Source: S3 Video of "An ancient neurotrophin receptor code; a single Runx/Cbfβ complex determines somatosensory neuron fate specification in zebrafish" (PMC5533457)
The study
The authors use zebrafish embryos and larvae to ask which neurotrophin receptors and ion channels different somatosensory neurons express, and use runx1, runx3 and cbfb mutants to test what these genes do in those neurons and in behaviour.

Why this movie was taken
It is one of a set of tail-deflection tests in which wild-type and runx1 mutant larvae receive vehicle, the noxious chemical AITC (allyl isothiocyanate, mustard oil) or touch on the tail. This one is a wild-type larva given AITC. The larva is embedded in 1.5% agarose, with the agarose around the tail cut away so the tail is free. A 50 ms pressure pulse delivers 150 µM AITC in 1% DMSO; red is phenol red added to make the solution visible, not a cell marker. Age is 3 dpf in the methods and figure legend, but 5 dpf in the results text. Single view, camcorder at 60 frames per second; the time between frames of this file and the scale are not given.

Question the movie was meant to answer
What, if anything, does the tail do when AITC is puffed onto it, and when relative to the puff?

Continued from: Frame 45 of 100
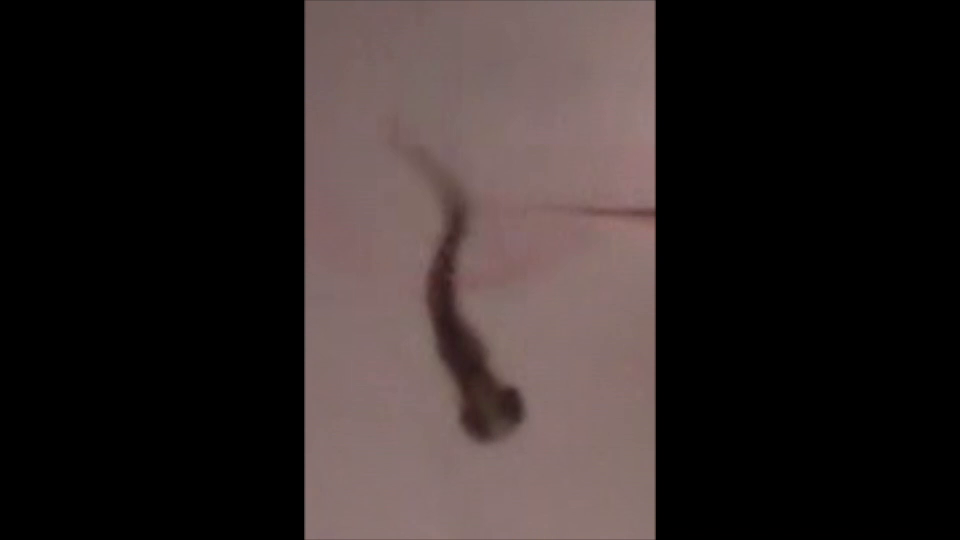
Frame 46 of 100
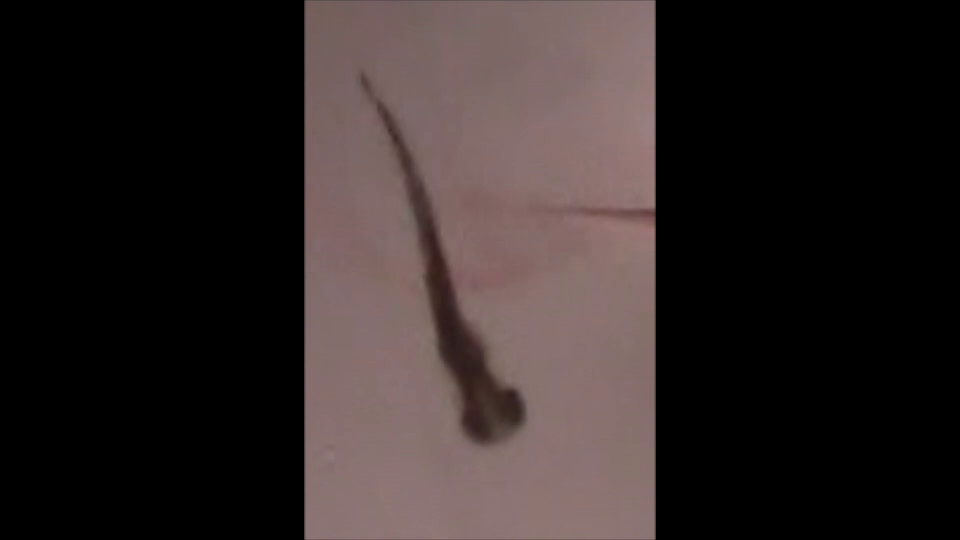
The larva's motor drive is probably weakening, because the S has flattened into a nearly straight tail. The mid-tail is still bowed slightly toward the pipette of its resting line, while the distal tail curves gently back the other way. Muscle on the pipette side may therefore keep a little tension, or this may be the remnant of the last stroke unwinding. Weak far-side contraction, or momentum from the return stroke, could account for the distal curve, while the elastic notochord and skin help straighten the tail.

This fits frame 45's second reading, a tail still unwinding, better than a new pipette-side stroke, although a beat could have fallen between frames. The tail was smeared at frame 45 and is now fairly sharp to its tip, so it has slowed and is less likely to be caught in a fast midline crossing. A turning point of a much smaller beat would look similar, so one frame cannot show that the bout has ended.

Dilute AITC still lies by the mid-tail, so any fading of the movement need not mean that the stimulus is gone.

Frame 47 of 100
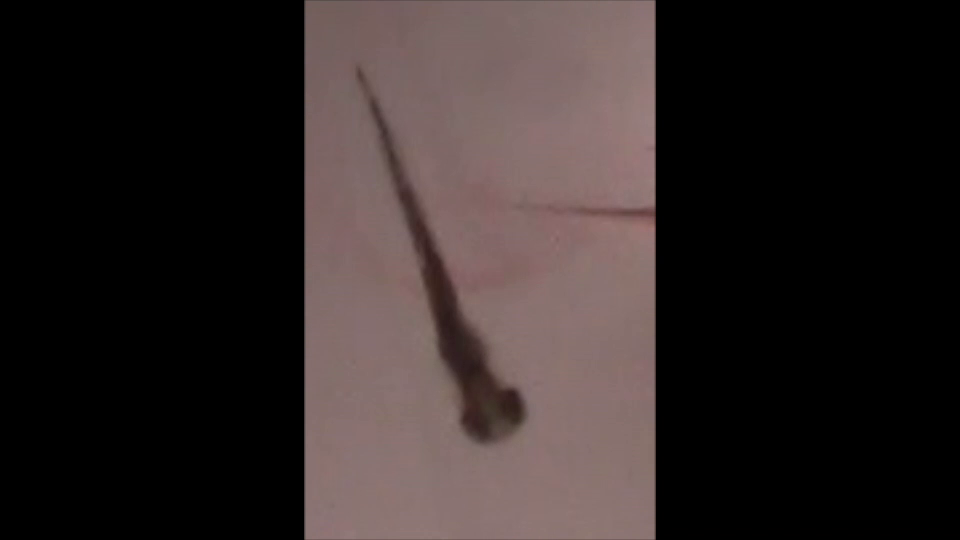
The larva's tail has settled almost straight along the trunk's line, so neither side's segmental muscle now clearly dominates. Within one frame step the mid-tail shifts away from the pipette while the tip hardly moves, which removes the shallow bow left at frame 46. The whole free tail now lies slightly to the far side of its original resting line.

The bow has probably been released by falling muscle tension and elastic recoil, and weak far-side contraction may explain the small overshoot. The tail stops near straight instead of crossing into a large far-side bend, and it is sharp to its tip. Both support weakening motor drive over a fast midline crossing, although a small beat could still follow.

The faint AITC cloud barely changes, so little water is being stirred and the mid-tail skin probably remains exposed.

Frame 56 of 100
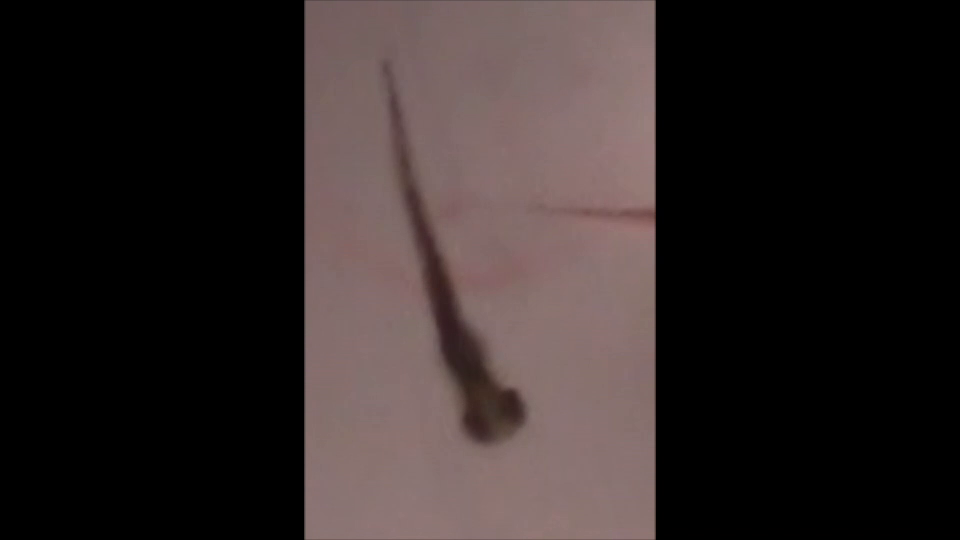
The larva has stopped beating, and its tail now creeps slowly instead of striking. From frame 47 the tail drifts toward the pipette, fastest up to frame 50 and almost still by frame 56, while the head and front trunk stay fixed. The mid-tail returns to its original line, but the distal tail passes it slightly, leaving a shallow curve hollow toward the pipette. No far-side stroke follows, which supports the fading drive I inferred at frame 47.

The slow, one-way deceleration resembles the passive spring-back after the puff, at frames 29 to 33, so elastic tissue working against water drag can account for most of it. Relaxation alone should end at the straight posture of frame 1, however. The remaining curve suggests weak residual tone in pipette-side muscle, a push from water still circulating after the strokes, or a small lasting change in resting shape.

The faint AITC cloud stays near the mid-tail with no new jet. The motor circuit is quiet although some irritant probably remains; dilution, TRPA1 desensitization or a finished motor bout could each explain that, and these frames cannot separate them.

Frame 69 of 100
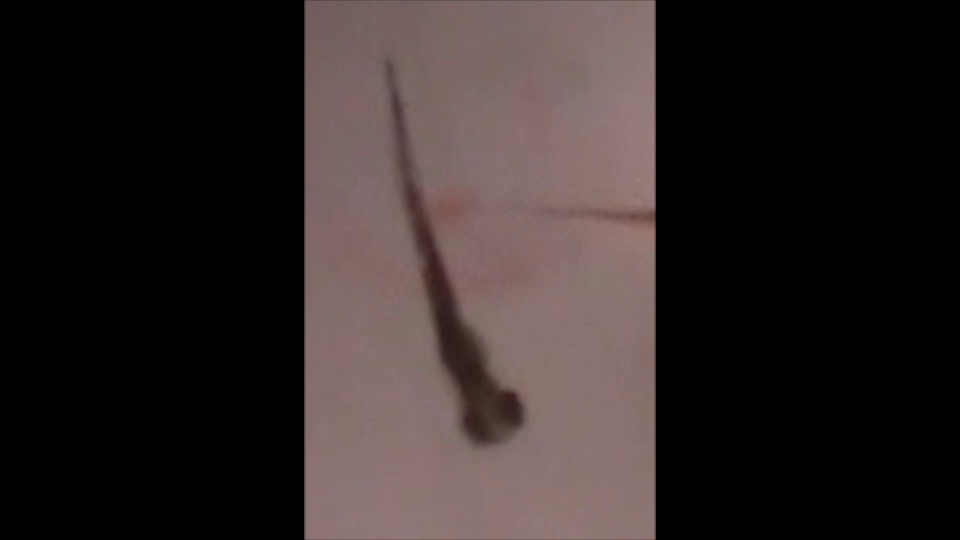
The larva's motor system stays at rest from frame 56 to 69: the tail keeps its shallow curve toward the pipette, and no beat or twitch interrupts it. The water also looks calm, since the faint AITC cloud barely shifts, so leftover circulation is now a poor explanation for the curve. Weak tone in pipette-side muscle remains possible, as does a passive new resting shape after the strokes.

The stimulus is changing, however. A dye patch builds up gradually at the mid-tail skin facing the pipette, without any push on the tail, so it is probably slow leakage rather than a pulse. This supports leakage as the source of the similar dense spot in frame 1. Sensory endings there probably meet some fresh AITC, yet the patch is still less than half as dense as that first spot, beside which the larva rested until the puff. The present quiet is therefore what a leak too weak to drive a bout would give. TRPA1 desensitization or a refractory motor circuit could also keep the tail still, but neither is needed to explain it.

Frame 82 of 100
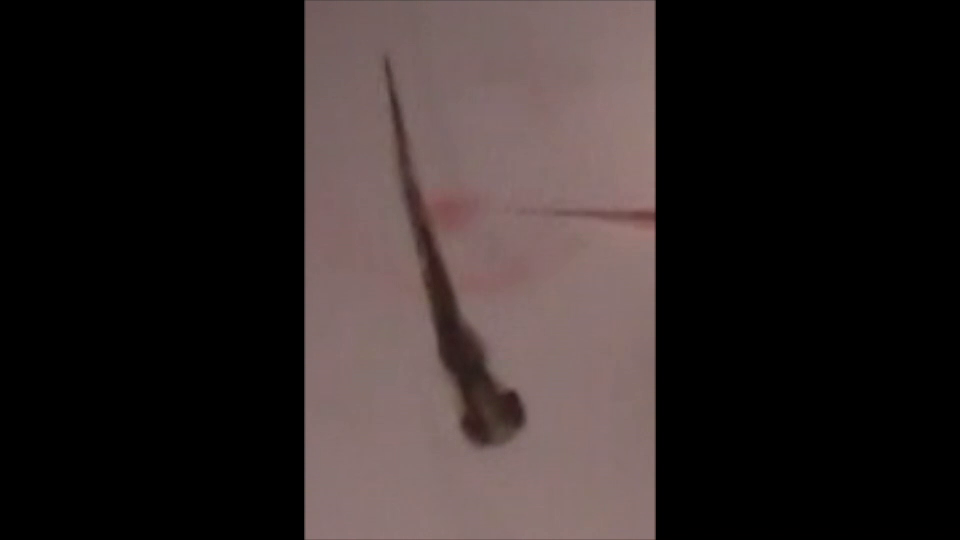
The larva's motor system stays at rest from frame 69 to 82: the tail keeps its shallow curve toward the pipette, with no twitch or beat. Because this posture persists in calm water, a passive resting shape now seems at least as likely as steady tone in pipette-side muscle.

The AITC patch remains against the mid-tail skin and becomes denser without a jet or any push on the tail, which fits continued slow leakage. Local sensory endings therefore probably still meet irritant, yet their input, if any, does not trigger a new bout. TRPA1 desensitization, lasting suppression of the spinal and hindbrain circuit, or a dose below threshold could each explain this.

A dose below threshold has the most support within this larva. The patch is still only about two-thirds as dense as the leaked spot of frames 1 to 26, and the tail was equally still beside that one until the puff struck. Dye density follows the solution and not how much AITC enters the skin, so this is suggestive only.

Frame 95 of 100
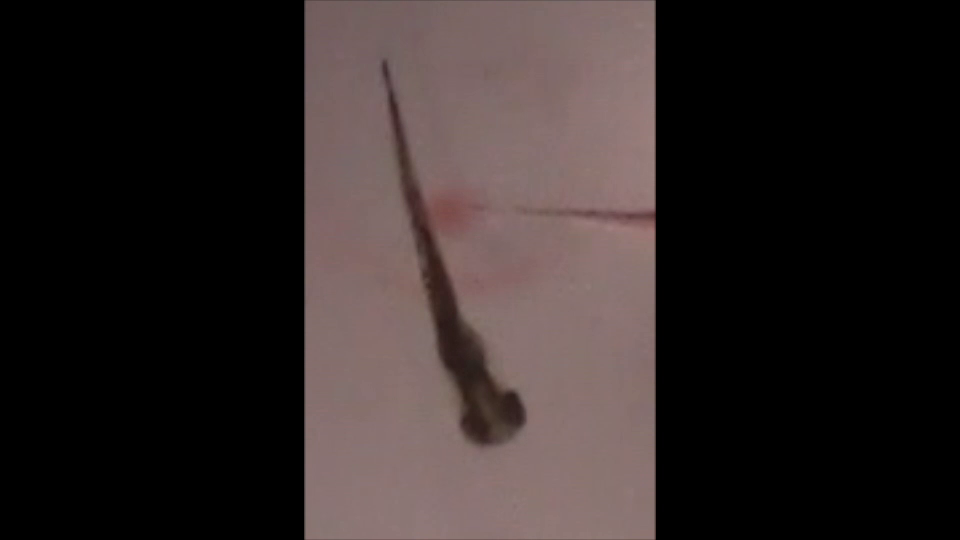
The larva's motor system stays at rest from frame 82 to 95: no twitch or beat appears, and the tail keeps its shallow curve toward the pipette, with at most a barely resolvable creep of the tip away from it. Nothing here suggests new muscle drive.

The AITC patch at the mid-tail skin grows slightly denser and rounder, with a faint link toward the pipette and no jet, which supports continued slow leakage. Sensory endings in the same stretch of skin have now been beside this growing patch for about as long as the larva rested beside the first visible spot. Neither exposure by itself moved the tail.

Slow leakage thus seems a poor trigger, before the bout as well as after it, and the pulse stands out as the event that preceded movement. The pulse brings more AITC faster and also pushes the tail, so this contrast cannot say which part mattered. TRPA1 desensitization or a refractory spinal or hindbrain circuit remain possible additions to the present quiet.

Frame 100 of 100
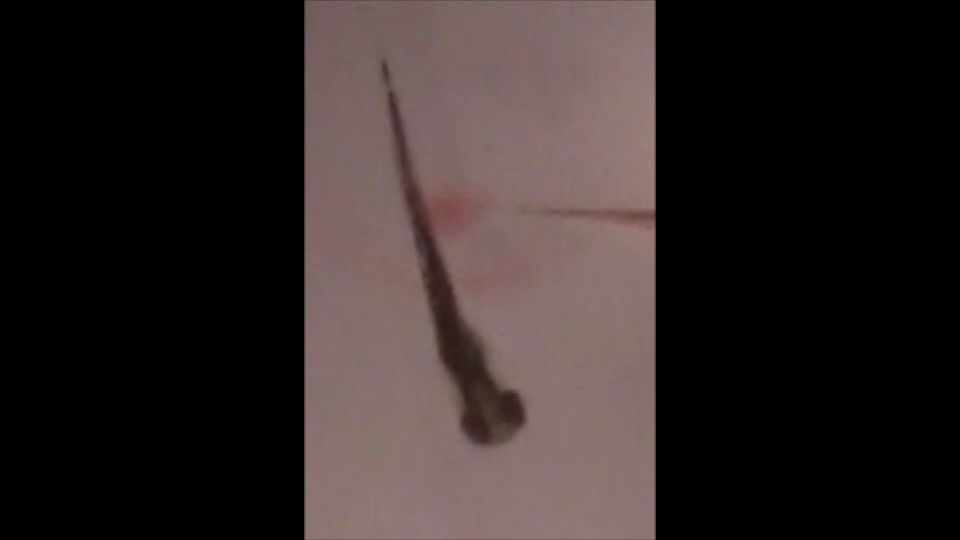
The larva's motor system stays at rest to the end of the movie: the tail keeps its shallow curve toward the pipette, and the head and trunk do not shift. The AITC patch stays against the mid-tail skin with little further growth. Sensory endings there are probably still exposed, but any firing they produce does not reach the muscles as a visible bend.

Over the whole movie, the larva rested beside leaked dye, was pushed aside by the puff at frames 27 to 29 and sprang partly back. It then produced a brief bout of large bends to alternating sides, from frame 36, and fell quiet for more than half the recording. That suits a spinal and hindbrain circuit that, once triggered, runs a self-limited bout rather than following the irritant continuously.

The active response starts nine file frames after the puff. TRPA1 activation by the fresh AITC is a plausible trigger, and in the companion movies a puff alone pushes the tail without starting a bout. Those puffs of vehicle pushed less hard, however, so touch input from this stronger jet is not fully excluded.

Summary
Somatosensory endings in the tail skin feed spinal and hindbrain circuits that drive segmental muscle on either side of the body. In other zebrafish work, AITC excites some of these neurons by opening TRPA1 (Trpa1b; PMC12633415). With the head and front trunk anchored, the free tail reports motor output; neuronal firing is not visible.

Times are frame numbers, because the interval is unknown. The larva rested through frame 26 although leaked dye already touched its mid-tail. The puff then threw dye past the tail and pushed the tail away from the pipette (27 to 29), and it sprang about two-thirds of the way back by 33. Frames 34 and 35 repeat frame 33. At frame 36 the tail folded into a hairpin toward the pipette, the first clearly active movement. Large bends then alternated sides through frame 44, probably through crossed inhibition, with S-shaped postures at 42 and 45. The tail was nearly straight by 47, crept into a shallow curve by 56 and stayed still to frame 100, while dye slowly built up again at the skin.

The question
The tail responds to the AITC puff with a short, vigorous bout of at least five large alternating bends (frames 36 to 44), ending near straight at 47. Beats may have fallen between frames or behind the repeats.

The bout starts nine file frames after the puff, which first moves tail and dye at frame 27. If each new image is one camera frame at 60 per second, that is about 0.12 to 0.15 s. The earlier displacement at 27 to 33 is best read as the jet's push and elastic return.

The companion movies support this. Vehicle puffs nudge the tail away from the pipette, and it returns without beating. AITC onto a runx1 mutant pushes the tail in the same shape, roughly 60% as far as here, and it too returns without beating. A beating response therefore does not follow from a push alone in those larvae. Each is one larva, and the vehicle pushes were only about a seventh as large as this one, so a touch contribution, or spontaneous swimming, is not fully excluded.

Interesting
1. The tail was pushed first and beat only later (frames 27 to 36). The lag may be the time AITC needs to cross the skin, react with TRPA1 and bring the escape circuit to threshold. Confidence is moderate that the push and the bout are separate, and low for the cause of the lag. High-speed video of vehicle and AITC puffs of equal force, repeated in trpa1b mutants, would test it.

2. The first large bend seen was toward the pipette (frame 36). Because the dye reached both sides, the chemical may give little directional information, unlike a localized touch. Confidence is low from one larva, since an earlier bend could be hidden by the repeated frames. Puffs from left and right, scored for first bend, would test it.

3. The larva stayed still as dye returned to the skin (frames 69 to 100), as it did beside the denser leaked spot before the puff. Slow leakage may simply be below threshold, though TRPA1 desensitization or a refractory circuit could add to the later quiet. The quiet is certain, its cause is not. Calcium imaging of sensory neurons during repeated calibrated puffs, with later touch, would separate these.

